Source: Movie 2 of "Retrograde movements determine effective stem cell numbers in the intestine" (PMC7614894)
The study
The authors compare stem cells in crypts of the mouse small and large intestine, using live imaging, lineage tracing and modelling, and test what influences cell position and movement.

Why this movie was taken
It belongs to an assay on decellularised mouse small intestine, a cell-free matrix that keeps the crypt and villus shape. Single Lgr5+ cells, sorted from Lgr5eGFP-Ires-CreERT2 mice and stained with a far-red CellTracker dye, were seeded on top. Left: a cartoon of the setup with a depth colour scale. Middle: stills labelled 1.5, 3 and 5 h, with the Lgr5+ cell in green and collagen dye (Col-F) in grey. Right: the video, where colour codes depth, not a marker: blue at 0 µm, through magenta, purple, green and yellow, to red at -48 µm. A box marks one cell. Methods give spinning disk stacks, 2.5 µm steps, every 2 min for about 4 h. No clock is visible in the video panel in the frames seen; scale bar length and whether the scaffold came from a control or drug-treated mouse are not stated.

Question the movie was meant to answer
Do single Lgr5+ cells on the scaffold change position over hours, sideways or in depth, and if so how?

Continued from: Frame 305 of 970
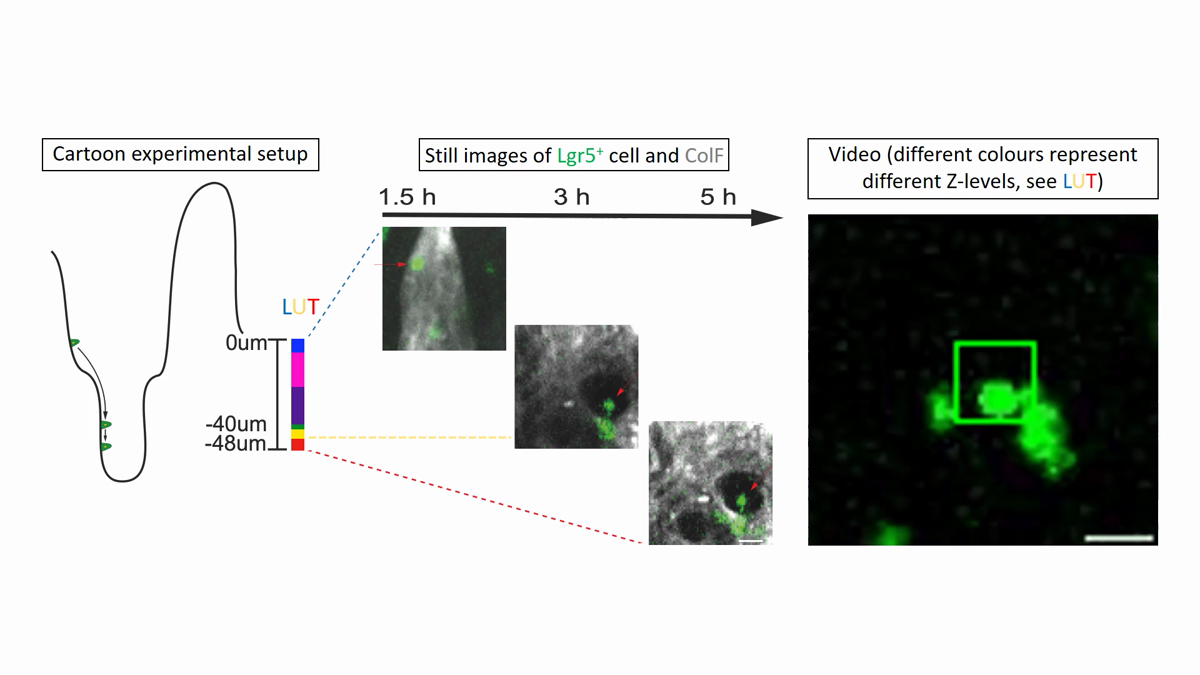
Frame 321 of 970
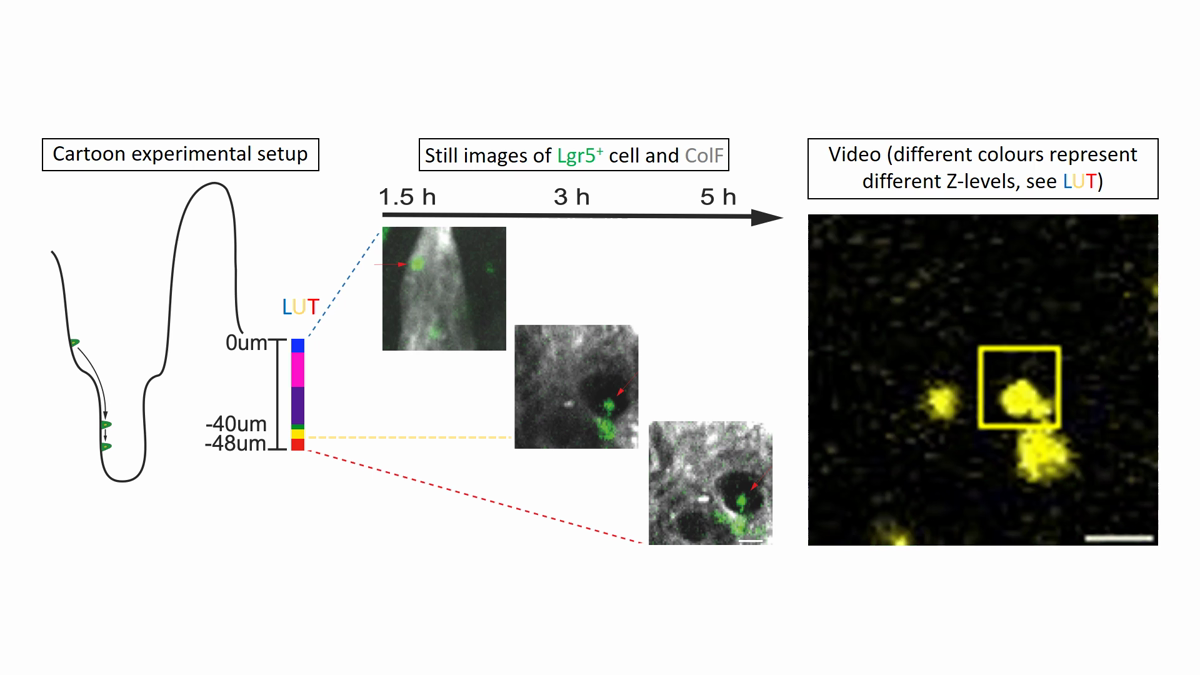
The tracked Lgr5+ cell now appears a few micrometres deeper, in the band matched to the 3 h still, where it sits in a crypt opening while the mass lies beside it, over the collagen wall at the rim. That step is smaller than a typical cell, so one cell could span both levels, and further descent is suggested rather than shown.

The cell also lies about half a diameter further across, toward the mass, while the small cell on its other side keeps nearly the same lateral position. This argues against simple scaffold drift and fits continued crawling, although a deeper slice through a tilted cell could add to the offset. A short lobe now points toward the mass where the thin bridge lay beside it before. It could be a protrusion gripping its neighbour, a stretched adhesion, or another small cell.

The mass looks shorter and rounder, perhaps because its cells are pulling together or because less of it reaches this level. The continued proximity makes adhesion a little more plausible, but the crypt wall could also keep the tracked cell near a mass anchored on its rim.

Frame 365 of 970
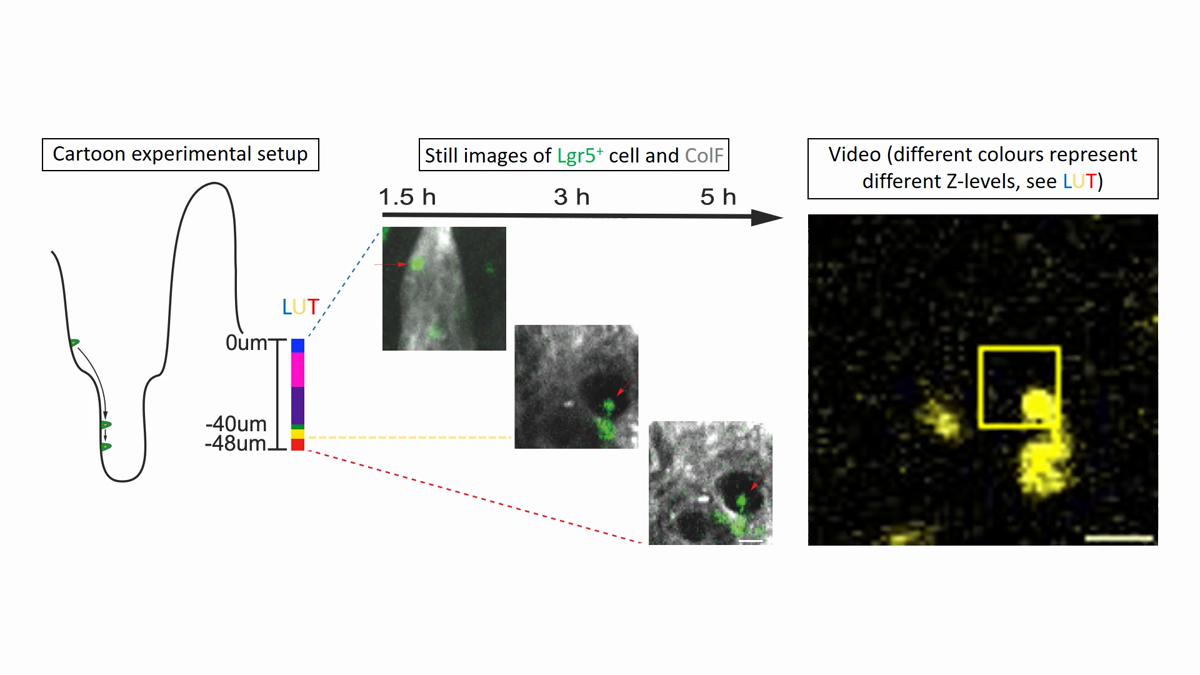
The tracked Lgr5+ cell slides about half its diameter further across, over several time points. It ends no closer to the mass's centre, so it moves around its neighbour rather than pulling in. Neither the mass nor the small cell on its other side shares that sideways move, which fits independent crawling. At right angles, the mass and the tracked cell shift the same way by about a fifth to a quarter of a diameter, so part of this may be scaffold drift. The small cell goes about twice as far in that direction, nearly half a tracked-cell diameter, so it is probably moving on its own as well. The displayed level is unchanged, giving no new evidence of descent.

The tracked cell becomes rounder, while the lobe beside it moves away from its body and now joins the mass. Correcting my last note, this makes a leading protrusion of the tracked cell less likely: a small cell, an arm from the mass or a stretched adhesion fits better. The continuing link supports adhesion, probably cadherin-based, though the crypt wall could also hold the tracked cell near the mass on its rim. The small cell lengthens and dims, probably spreading or leaving this level.

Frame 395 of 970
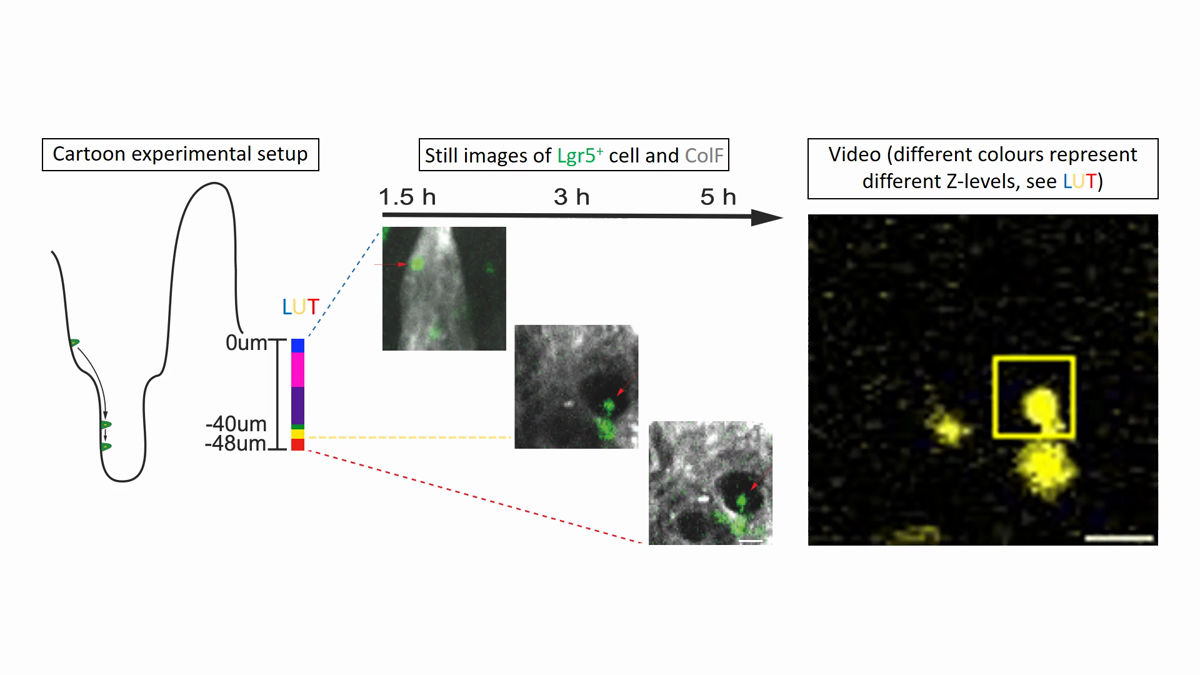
The tracked Lgr5+ cell pauses within the crypt while keeping its link to the mass. It and the mass move by only about a tenth of a cell diameter, so the larger shift of the box is recentring, not migration. The displayed level is unchanged, giving no new evidence of descent.

The link remodels instead. The lobe that had joined the mass thins, and a short tail now tapers from the tracked cell toward the mass, which rounds up. This reopens a protrusion or tether from the tracked cell, which I had called less likely. An actin-rich adhesion under tension, probably cadherin-based, would fit, but so would a small cell between them, and the box edge hides the exact junction.

The small cell on the other side loses its faint far end and becomes compact. Its centre shifts by only about a fifth of a tracked-cell diameter, late in the interval, and the gap to the tracked cell hardly changes, so this is rounding or slight shared drift rather than an approach. Its earlier lengthening and dimming was more likely spreading than leaving this level. The cell at the field margin moves farther, nearly half a tracked-cell diameter along the edge, and so is probably travelling on its own.

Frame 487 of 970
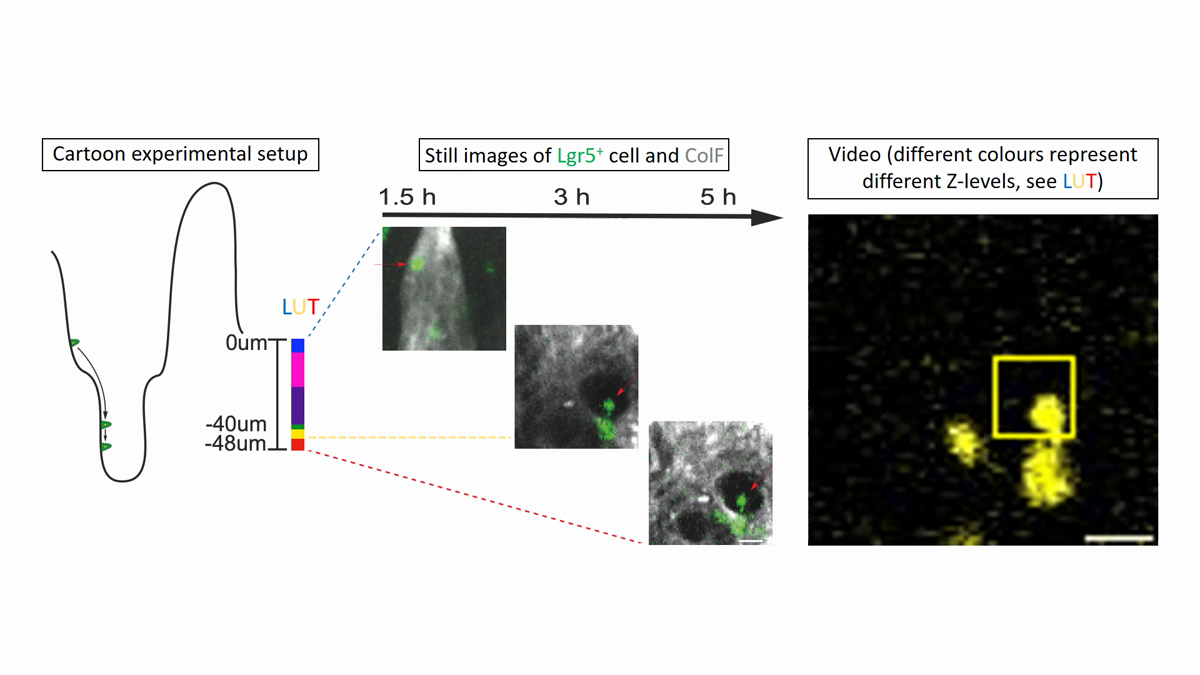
The tracked Lgr5+ cell stays parked beside the mass while neighbouring cells keep moving within the same displayed level. Its net shift is only about a fifth of its diameter, mostly in a late step that the mass shares, so this is probably scaffold drift rather than crawling or a tow. There is no new evidence of descent.

The link between them narrows to little or nothing mid-interval, then returns as the mass becomes irregular and tapers toward the tracked cell. The repeated contact, with spacing almost constant, fits a dynamic adhesion, probably cadherin-based, but the box edge and crypt confinement still leave that open. The neck now seems to belong at least partly to the mass, weakening my idea of a tether from the tracked cell alone.

The small cell advances about half a tracked-cell diameter, closing more on the mass than on the tracked cell, and a signal at the field margin travels farther along it. Both probably reflect independent crawling. A faint thread between the small cell and the mass appears only at the end, too briefly to call a protrusion.

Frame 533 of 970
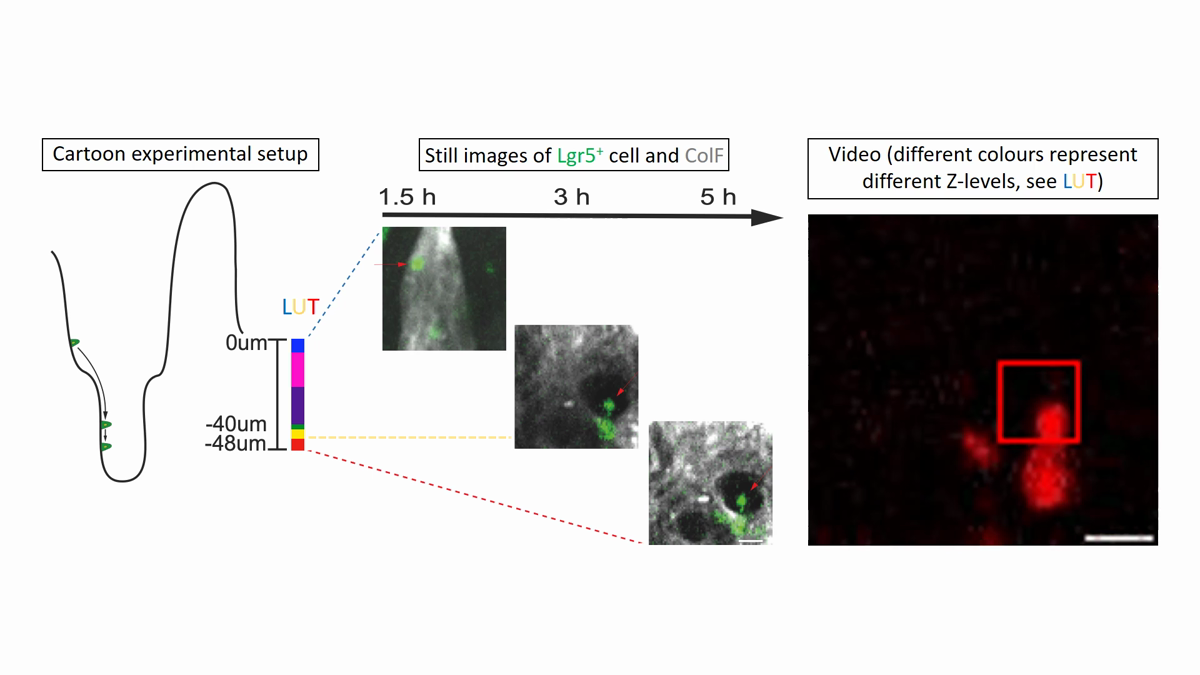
The tracked Lgr5+ cell is now shown at the deepest band, near -48 µm, which the figure matches to the 5 h still of a cell inside a crypt opening with the mass over the wall beside it. The whole view switches level at once and every neighbour reappears in nearly the same arrangement, so this step of a few micrometres could be sampling the lower part of the same cells. Further descent is the authors' reading, not a movement seen here. The tracked cell and mass stay bright while the small cell and the margin signal are weaker, perhaps because those two lie mostly higher.

Laterally, the tracked cell moves only about a fifth of its diameter, but its neck with the mass persists across the switch and broadens. This favours real, probably cadherin-based contact over a chance overlap, though the crypt wall may simply hold the cell near the rim. The small cell lies about two fifths of a tracked-cell diameter nearer the pair. More than half of that shift appears at the switch itself, so a deeper slice through an oblique cell could account for much of it, with slow crawling for the rest. The earlier thread is gone; it pointed roughly that way, but too briefly to count as a leading protrusion.

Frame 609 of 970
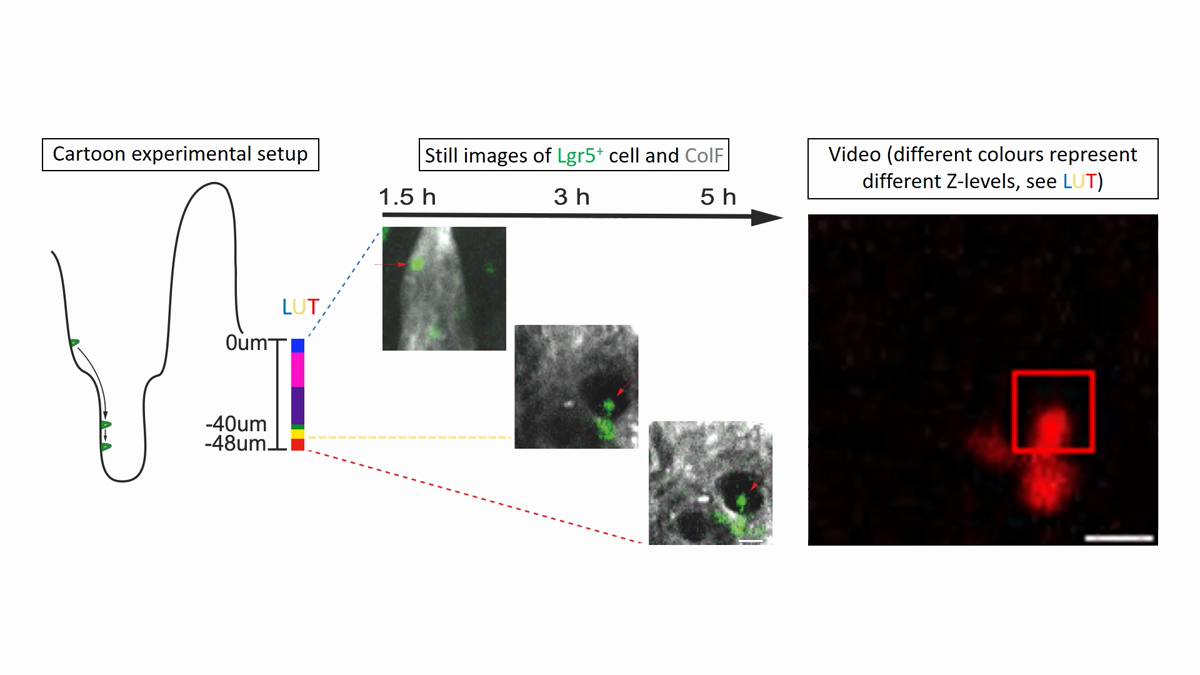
The tracked Lgr5+ cell holds its place in the crypt while its contact with the mass is pulled thin and then rebuilt. Its own net shift is within the flicker, and the displayed level is unchanged, so there is no new evidence of descent. The mass does most of the work: it rounds up and its centre draws back slightly, narrowing the neck to a faint strand, then it broadens toward the tracked cell and the neck returns. This repeats the earlier thinning and recovery. It fits actomyosin contraction pulling on a cadherin-based junction that survives or re-forms, though crypt confinement could also bring the cells back together.

The small cell advances about a third of a tracked-cell diameter, and its dim, broadened end now reaches the pair near their neck. It may be spreading onto them after crawling in, but blur or overlap at a slightly different depth could look the same. Its approach while the tracked cell stays put argues against scaffold drift. Contact needs to persist before a three-cell cluster can be claimed.

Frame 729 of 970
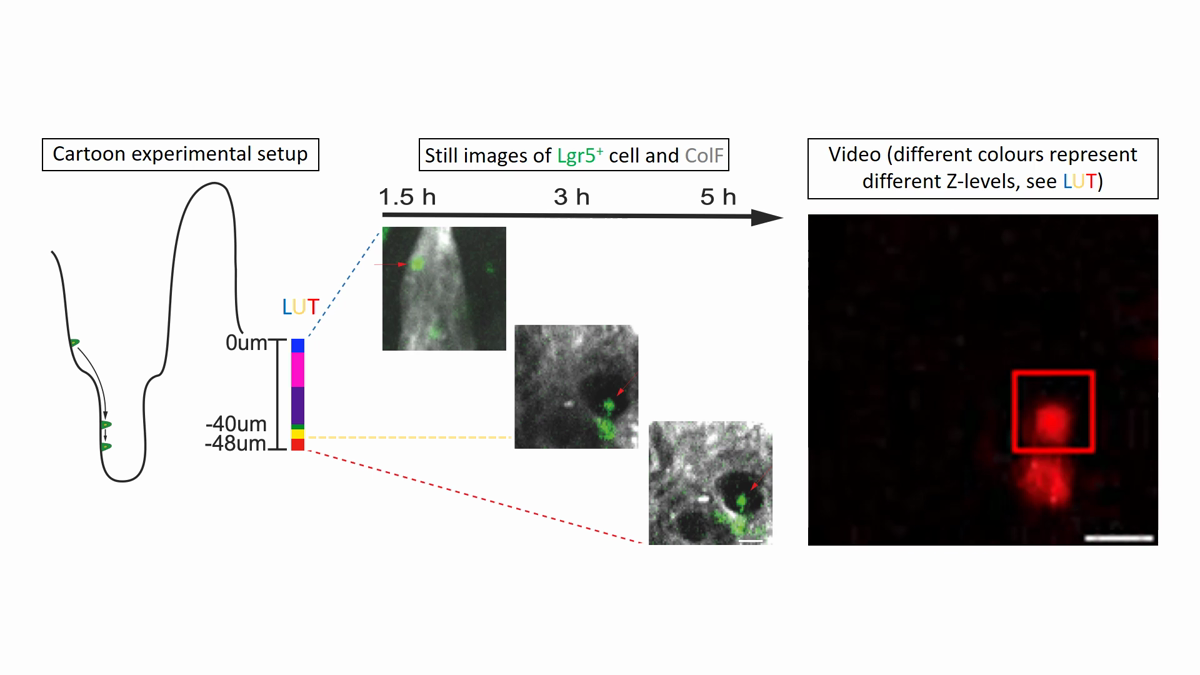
The small cell finishes its approach early in the interval by closing on the mass rather than on the tracked Lgr5+ cell. It narrows to a dim arm reaching the mass's near shoulder, shrinks against it, and is then no longer separate. The mass keeps an uneven shoulder on that side, so the small cell probably joined it, through cadherin adhesion or by crawling over it. It could also have left this level, since it was already fading, and no lasting three-cell cluster is shown. This shifts my last note: its contact was mainly with the mass, not equally with the pair.

The tracked cell rounds up and otherwise stays put, while the displayed level is unchanged, so there is no new evidence of descent. Its neck to the mass thins, returns as an oblique strand on the small cell's side, then weakens again. A dynamic junction still fits, but material from the small cell may now contribute to that strand. The near-constant spacing could reflect adhesion or simply confinement by the crypt.

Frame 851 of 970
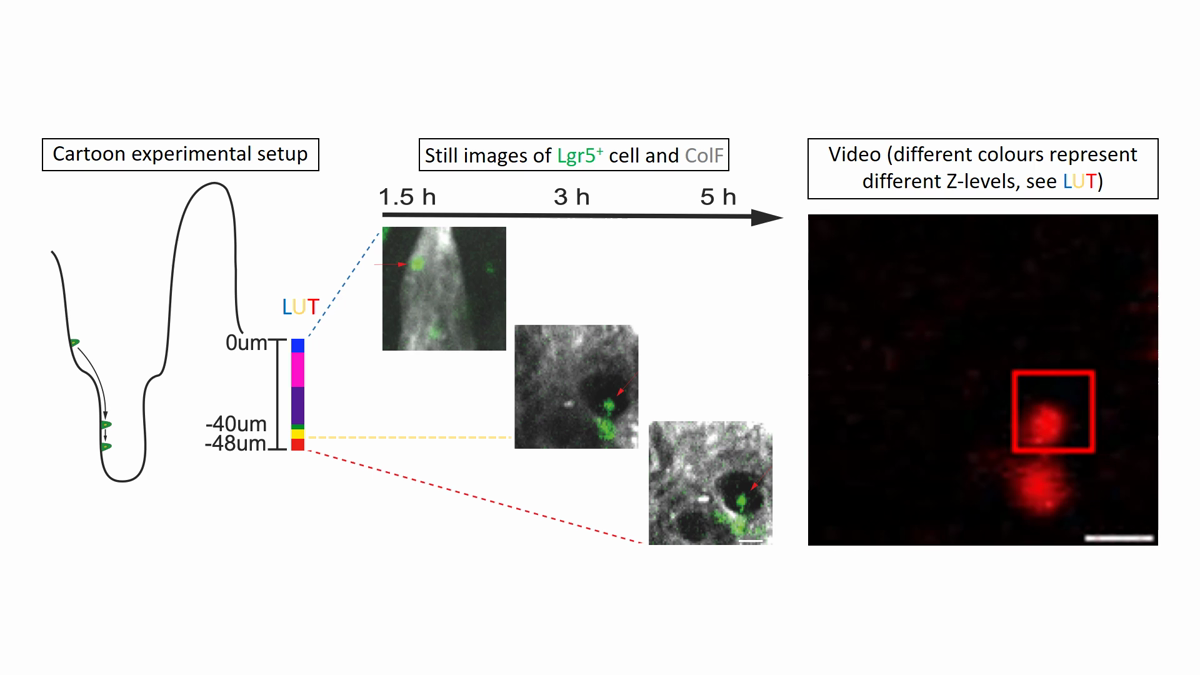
The tracked Lgr5+ cell remains parked in the crypt beside the mass. Both shift the same way by only about a sixth of a tracked-cell diameter and keep almost the same spacing, as drift, confinement or adhesion would all allow. The displayed level is unchanged, so there is no new evidence of descent.

The mass is the more active partner: it rounds up, then loosens and becomes irregular again, probably through cycles of cortical actomyosin contraction and relaxation. As it rounds, the dim material on its near shoulder almost vanishes; it then reappears as a faint patch, reconnects as an arm and ends as a diffuse haze. To correct my last note, the small cell had not clearly merged with the mass or left: it may persist at its edge, drifting in and out of this level, though the arm could equally be an extension of the mass itself.

The neck to the tracked cell stays thin or absent, so lasting adhesion remains unproven.

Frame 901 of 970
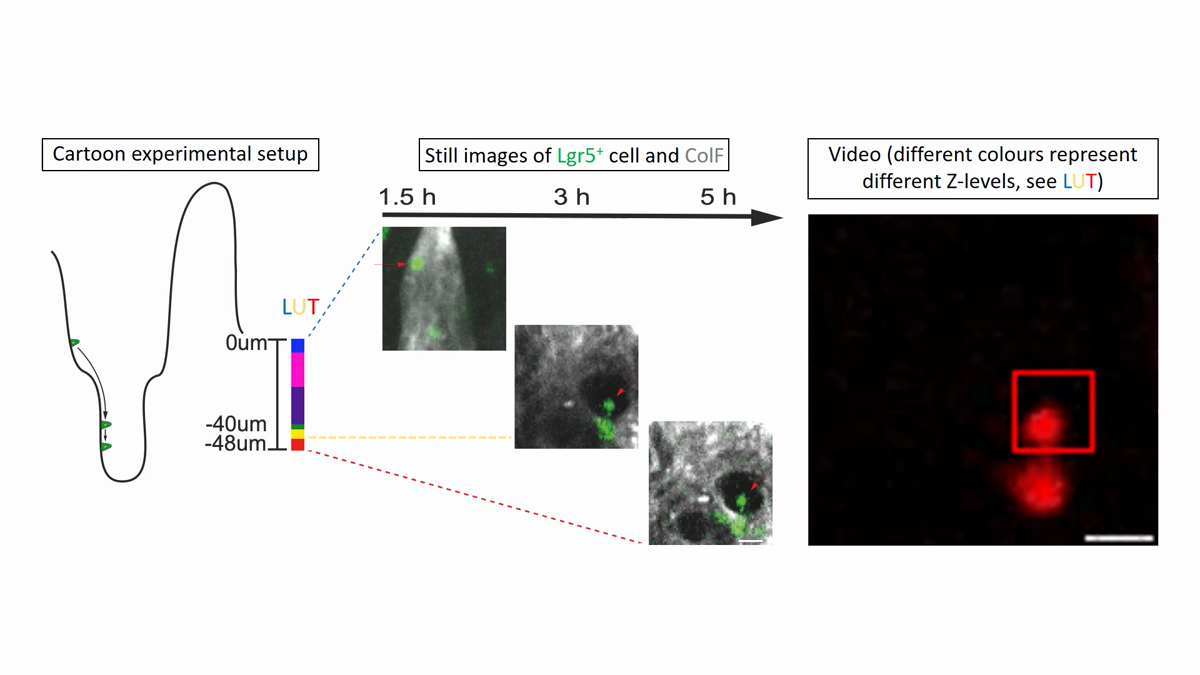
The tracked Lgr5+ cell stays parked in the crypt beside the mass. It rounds up and then broadens slightly, but neither cell's position nor the spacing between them changes beyond flicker. The displayed level is also unchanged, so there is no new evidence of descent. This long residence could reflect grip on the matrix, adhesion to the mass or simple confinement by the crypt.

The dim material on the mass's shoulder first gathers into a distinct arm as the mass rounds up. The arm then goes, leaving a short point on the mass, and by the end only a blunter shoulder remains. This sequence fits an extension retracting into the mass by actomyosin contraction, which makes the surviving small cell of my last note less certain. A faint patch appears briefly apart from the mass, so a cell passing in and out of this level is still possible.

The mass also tapers toward the tracked cell again after a clear gap, consistent with intermittent contact rather than a stable junction.

